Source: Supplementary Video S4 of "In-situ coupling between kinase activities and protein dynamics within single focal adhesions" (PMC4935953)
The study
The authors put FRET biosensors for the kinases Src and FAK at FAs of living cancer cells, and track single FAs while the cells adhere and spread on fibronectin-coated glass, to compare kinase activity with FA structure over time.

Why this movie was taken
It is a representative single FA at a corner of a cell (MDA-MB-231 human breast cancer cells) expressing the FAT-FAK biosensor; no inhibitor is mentioned. Both panels show the same field in greyscale YPet intensity (biosensor location and amount), with the tracked FA filled in colour. Left ("Ratio"): colour gives the average ECFP/FRET ratio within the FA, which reports FAK activity. Right ("Intensity"): colour gives the total YPet intensity within the same FA, used as a measure of FA structure. Cold colours are low, hot colours high. Clock in minutes, 0.0 to 14.6, 12 frames; no scale bar visible.

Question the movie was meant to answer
How do FAK activity and total biosensor intensity at one FA change over time, and how do their timings compare?

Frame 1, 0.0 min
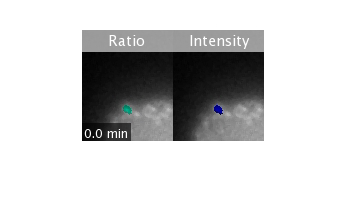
A breast cancer cell is gripping fibronectin at its corner through a small focal adhesion, which already shows moderate FAK activity while holding little biosensor. In such adhesions, clustered integrins bind fibronectin outside the cell and connect through talin, vinculin and paxillin to actin. Actomyosin tension and new recruitment normally enlarge the plaque, and turnover later dismantles it. FAK docks there through its FAT domain, and clustering helps it autophosphorylate at Tyr397, creating a binding site for Src; together they phosphorylate partners such as paxillin and p130Cas, influencing both assembly and turnover.

The biosensor borrows the FAT domain to reach these sites. Phosphorylation by FAK changes its shape and lowers FRET, so the ECFP/FRET ratio reports activity per sensor, whereas summed YPet reports how much sensor the adhesion holds, combining area and density. Following both asks whether signalling leads, matches or trails structural growth.

Now the tracked adhesion is a compact, slightly elongated patch right at the cell margin, with its ratio in the low-to-middle range but its total intensity at the bottom of its scale. This fits a young adhesion whose FAK is signalling before much plaque has built up, though a shrinking one could look the same in a single frame.

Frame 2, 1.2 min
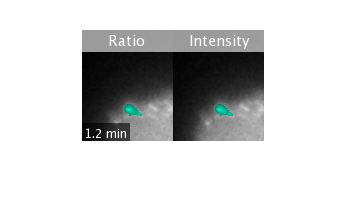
The adhesion is assembling quickly while FAK activity per sensor barely moves. In just over a minute the plaque has grown to about two and a half times its starting area, and its total YPet has climbed from the bottom of the scale to the low-to-middle range, whereas the ECFP/FRET ratio stays at its starting value. This supports the young, growing adhesion suggested earlier over a shrinking one. New FAT-binding sites, probably on paxillin arriving with talin and vinculin, seem to be added with FAK already about as active as in the original patch. The cytoplasm also brightens by about a tenth, so a little of the gain is shared by the whole field.

Growth is directional: the outer end stays at the margin while a tapered tail extends into the cell, which could reflect actomyosin pulling inward along attached actin. The tail covers a spot that was separate before, however, so much of the gain may be fusion, or the tracking outline now including that neighbour. Another bright spot has strengthened near the cell's adjacent edge, probably a second adhesion.

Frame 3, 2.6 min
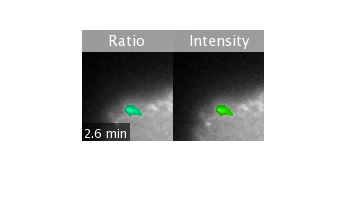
The adhesion is now maturing mainly by packing in more biosensor rather than spreading. Its total YPet rises from the low-to-middle range to about mid-scale while its footprint hardly changes, so sensor density must have gone up. More FAT-docking sites are probably being added within the existing plaque, as paxillin and its partners fill in along integrins already bound to fibronectin. The inward tail is now continuous with the body instead of joined by a narrow neck, which favours real consolidation of the two patches over a tracking artefact.

FAK activity per sensor rises only slightly, a step too small to trust alone. Structure is therefore gaining faster than the ratio so far, and most incoming sensor seems to meet FAK about as active as before.

Around the adhesion, a faint sheet of cytoplasm now reaches beyond it, probably a thin protrusion advancing past a fixed anchor. The spot on the adjacent edge persists, supporting a second adhesion there.

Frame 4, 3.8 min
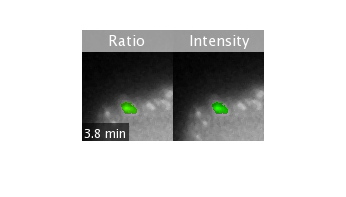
FAK activity now rises while the adhesion's structure pauses. The ECFP/FRET ratio makes its first clear step, from the low-to-middle range to about mid-scale, while total YPet holds level or slips slightly. Because the ratio is an average per sensor, extra sensor alone would not raise it; the simplest reading is that a larger share is phosphorylated. Probably the FAK clustered during the earlier build-up is now autophosphorylating and pairing with Src, or tension on the plaque is helping open it; less phosphatase action would look the same. The cytoplasm dims slightly over this interval, so a smaller contribution from sensor outside the plaque could add a little. In this adhesion the main activity rise follows the initial loading, though one interval cannot establish a lag.

The plaque keeps a similar area but becomes stubbier, its tail less distinct. Its small shift is shared by neighbouring adhesions, so it looks like movement of the whole field rather than sliding. Fresh spots along the adjacent edge suggest that the cell is adding new adhesions around this corner.

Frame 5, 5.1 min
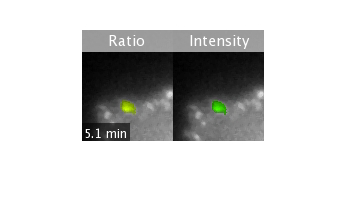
FAK activity per sensor keeps climbing, while the adhesion's structure barely grows. The ECFP/FRET ratio moves from about mid-scale to clearly above it, a smaller step than the one before, but in the same direction, which makes that rise unlikely to be flicker. Total YPet edges up only slightly within a similar footprint, so the plaque has not disassembled. Signalling is thus intensifying on a scaffold that has held near mid-scale since 2.6 min, strengthening the case that activity trails the first loading here. Phosphorylated sensor is probably accumulating as clustered FAK, perhaps paired with Src, outpaces local phosphatases; rising tension could contribute, but force is not measured. The cytoplasm dims by about a tenth, probably as the spreading cell flattens, so less diffuse sensor within the outline could also shift the average.

The cell is meanwhile strengthening its grip around the corner. Adhesions along the adjacent edge stand out more strongly from the dimmer cytoplasm, and thin cytoplasm now fills more of the space around them, consistent with continued spreading. Another adhesion farther along the margin also brightens, so recruitment continues elsewhere while the tracked plaque nearly holds steady.

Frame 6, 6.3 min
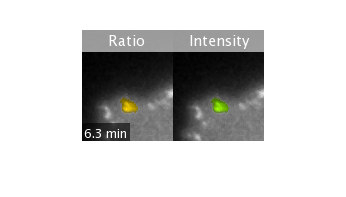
The adhesion has resumed building while its FAK activity keeps rising, so signalling and structure now climb together. The ECFP/FRET ratio makes a third clear gain in a row, moving into the upper part of its scale, and total YPet rises from about mid-scale to somewhat above it as the plaque's area grows by about a quarter. The plateau of the last few minutes was therefore a pause. One possibility is positive feedback, with active FAK and Src phosphorylating paxillin and p130Cas and thereby favouring further recruitment, but rising tension could drive both readouts, and this timing cannot separate them.

The added sensor sits in a slightly broader body and a dim lobe reaching toward the cell margin, while the narrow inward tail is gone. This suggests new plaque forming at the outer end, though a dim lobe could partly reflect the tracking outline. On the adjacent edge, a neighbouring adhesion has lengthened into a curved streak, consistent with its own growth or fusion with a nearby patch.

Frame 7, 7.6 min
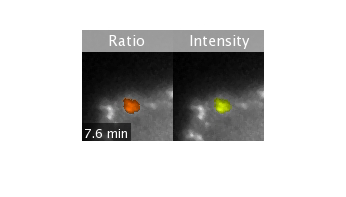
FAK activity per sensor takes another large step while the adhesion keeps loading, so signalling and structure rise together for a second interval. The ECFP/FRET ratio moves well into the upper part of its scale, and total YPet makes a smaller gain, further above mid-scale. Each rise is measured against its own scale, so they cannot be compared as amounts, but activity now sits nearer the top of its range than structure does. The adhesion therefore loaded first, and its activity has since caught up, probably through continued FAK autophosphorylation and Src pairing in the crowded plaque.

The plaque becomes rounder as its body and outer lobe fill out slightly, which supports real growth rather than a loose tracking outline.

Neighbouring adhesions diverge: the curved one on the adjacent edge brightens by about a fifth and gains an outer arm even though the cytoplasm dims again. On the opposite side, the nearest patch fades only as much as the cytoplasm does, so it is probably holding its sensor, whereas the adhesion farther along the margin loses more. That suggests local control of assembly and turnover, although a slight focus change could contribute to the far adhesion's fading.

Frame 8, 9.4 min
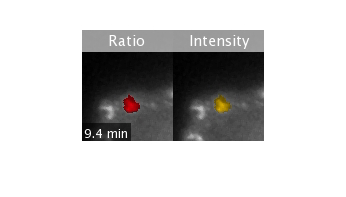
FAK activity per sensor reaches the top of its range while the adhesion keeps growing on its own scale, making this the third interval in which signalling and structure rise together. The ECFP/FRET ratio reaches the hot end and total YPet moves into the upper range, so high activity has not yet tipped this plaque into net disassembly. FAK and Src can promote turnover in other settings, but here their balance with recruitment still favours assembly.

The surrounding cytoplasm dims by about a quarter in this interval, its steepest drop so far, and the plaque itself also looks less bright. The cell is probably flattening as it spreads, with bleaching or focus as alternatives. Less cytoplasmic sensor within the outline, or YPet bleaching, could inflate the ratio, so this last step is less secure than the earlier ones.

The plaque pushes a dim point toward the margin while its inner end stays put, probably newer, sparser plaque added at the outer end.

On the adjacent edge, the curved adhesion's outer arm thickens despite the dimming, whereas a small spot inward of it vanishes and patches on the opposite side lose contrast. Selective turnover of weaker adhesions is likely, although focus may contribute.

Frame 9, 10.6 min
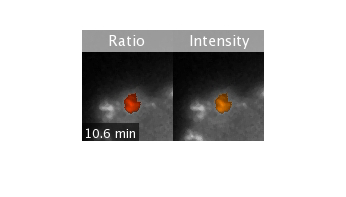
FAK activity per sensor slips for the first time, while the adhesion keeps building. The ECFP/FRET ratio steps back slightly from the hot end of its scale as total YPet climbs further into its upper range, so activity may have peaked before structure. One small decrease could still be fluctuation, but YPet bleaching would tend to raise the ratio, so it does not easily explain the fall. Phosphatases may be gaining on FAK, or newly arrived, less phosphorylated sensor may be diluting the average. The second idea fits the dim outer lobe, which broadens toward the margin and enlarges the plaque.

Between this adhesion and the next one along the margin, the thin cytoplasm draws back into a concave edge. That is probably contractile membrane and cortex pulling in between anchored points, though tension is not measured. On the adjacent edge, the curved adhesion keeps its outer arm while its inner arm dims, suggesting that its plaque is being redistributed outward.

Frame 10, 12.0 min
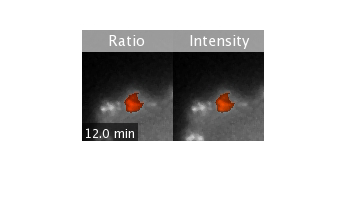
The adhesion is still adding plaque while its FAK activity levels off, so structure is now catching up with signalling. Total YPet makes another modest gain, into the hot end of its scale, whereas the ECFP/FRET ratio holds unchanged, just below its earlier high. The lack of a rebound makes a peak near 9.4 min more credible, with structure continuing to build afterward. FAK phosphorylation and phosphatase action are probably near balance, and a steady average implies that most newly loaded sensor is phosphorylated about as much as the rest, which weakens simple dilution as the cause of the earlier dip.

The plaque's inner body broadens slightly and a point extends along the margin toward the next adhesion, leaving a notch beside the outer lobe. The lobe covers little more area but brightens faster than the body, so it is probably filling in. Meanwhile the curved neighbour's inner arm almost disappears and its outer arm breaks into patches. It brightens no more than the cytoplasm, which recovers by about a seventh, so partial disassembly now fits better than the outward redistribution I suggested. A small spot between the two adhesions strengthens.

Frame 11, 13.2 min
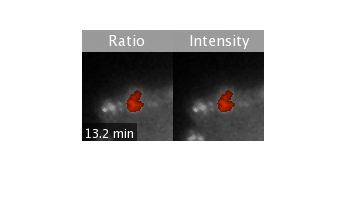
FAK activity per sensor holds its high plateau while the adhesion continues to build, so signalling has not entered a decline. The ECFP/FRET ratio rises by a barely readable amount and stays below its 9.4 min high, so that high may have been a brief peak or a fluctuation, followed by a slightly lower steady level. Total YPet makes a small gain and now sits about as high on its own scale. The cytoplasm falls by about a quarter and the plaque's own brightness by about an eighth, so the structural gain is best read as signal rising above a dimmer surround, not as a brighter plaque.

The plaque pushes its outer lobe farther toward the margin as a finger, deepening the notch beside it, while its inner body shrinks slightly; new sites are probably being added outward. Thin cytoplasm refills the concave edge nearby and advances past it, suggesting renewed protrusion after the retraction. The patch beyond the notch loses contrast, whereas the curved neighbour dims about as much as the tracked adhesion does, so its dimming is no evidence of faster turnover in this interval.

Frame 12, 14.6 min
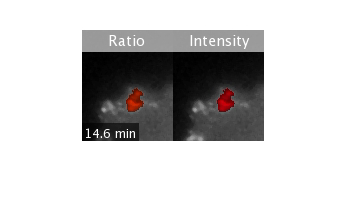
The adhesion is still adding plaque at the end of the movie, while its FAK activity per sensor stays high and unchanged. Total YPet reaches the top of its scale, whereas the ECFP/FRET ratio holds exactly where it was, slightly below its 9.4 min high. This supports a plateau, probably a balance between FAK phosphorylation and phosphatases that is maintained as new sensor docks. The outer lobe broadens again toward the margin and now has its own bright centre, separate from the body's, so it may be a nascent adhesion merging with the older plaque as well as an extension of it.

Across the movie, loading began first, activity then rose steeply and levelled off by about 9.4 min, and structure kept growing, lately almost entirely in the outer lobe. Sustained activity therefore accompanies net assembly here, though one adhesion cannot show which drives the other.

The faint patch beyond the notch regains contrast, so its earlier fading was not steady turnover and may have been fluctuation or focus. The curved neighbour's body dims, leaving a compact outer spot, consistent with continued partial disassembly.

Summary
A focal adhesion couples integrins on fibronectin to actin and recruits FAK, which autophosphorylates, partners with Src and can promote both assembly and turnover. The FAT-FAK biosensor reports FAK activity per sensor (ECFP/FRET ratio) and the amount of sensor held (total YPet).

Here a small adhesion at a breast cancer cell's corner loads quickly from 0.0 to 2.6 min, first enlarging about two-and-a-half-fold, perhaps largely by fusing with a neighbouring spot, then packing in more sensor, while activity barely changes. Loading then nearly pauses until 5.1 min as activity begins a steep rise. From 6.3 to 9.4 min both climb together, consistent with feedback between signalling and recruitment or with a shared driver such as tension. After 9.4 min activity holds slightly below its high, probably because phosphorylation and dephosphorylation balance, while the plaque extends toward the margin. It is still gaining sensor on its scale at 14.6 min. The nearby cytoplasm loses more than half of its YPet signal between 1.2 and 14.6 min, probably as the cell flattens, though bleaching or focus could contribute. Neighbouring adhesions meanwhile appear, grow or fade, so the cell's grip is remodelled locally.

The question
Both readouts rise overall, but on different schedules. Total YPet starts first, climbing from the bottom of its scale to about the middle by 2.6 min, when the ratio has hardly moved. The ratio makes its main rise from 2.6 to 9.4 min, with its largest early step by 3.8 min, then plateaus; total YPet keeps rising and is highest at 14.6 min. Each reaches the middle of its own range about two minutes apart, total first. Activity therefore starts later but levels off earlier. The frames at 0.0, 3.8, 7.6, 10.6 and 14.6 min show this crossover.

The movie answers partly. The order is clear for this adhesion, but exact lags are not: samples are 1.2 to 1.8 min apart, the scales differ, structure never peaks, disassembly is absent, and one adhesion cannot establish generality or cause. In fibroblasts on micropillars, force led FAK activity by about 32 s and FAK activity led adhesion area by about 21 s (PMC12494029), lags this sampling could not resolve. The ratio rise also runs alongside the cytoplasmic dimming, so part of it could come from less diffuse sensor within the outline or from YPet bleaching. In the companion Src movie the ratio climbs most of its range while the cytoplasm stays about level, so dimming is not needed for such a rise, but it is not excluded here.

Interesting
The adhesion's later growth is polarized outward: after 9.4 min the outer lobe roughly triples in area while the inner body does not enlarge, and the lobe ends with its own bright centre. New plaque may follow a protruding margin, or a nascent adhesion may be merging. I am fairly confident of the extension, but not of its cause. Dual-colour imaging of paxillin and actin, with photobleaching recovery at each end, would help.

Loading may not need high FAK activity. Here most of the first loading precedes the ratio rise, and in the paper's movie of an adhesion treated with the FAK inhibitor PF228, the ratio sits at the bottom of its scale while total YPet roughly doubles before falling. FAK inhibition also slightly raised YPet in adherent fibroblasts (PMC12494029). This argues against FAK activity being required for recruitment, though not against feedback that modulates it. Confidence is moderate; adding the inhibitor at the 2.6 min stage of a new adhesion would test it.

The curved neighbour on the adjacent edge brightens until about 7.6 min, then loses its inner arm while the tracked adhesion's total keeps rising. Adhesions may compete for load or components, or turn over independently. Confidence is low, because neighbours have no ratio readout and several late brightness changes are shared by the whole field. Tracking all adhesions with traction-force imaging, then ablating one, would test competition.

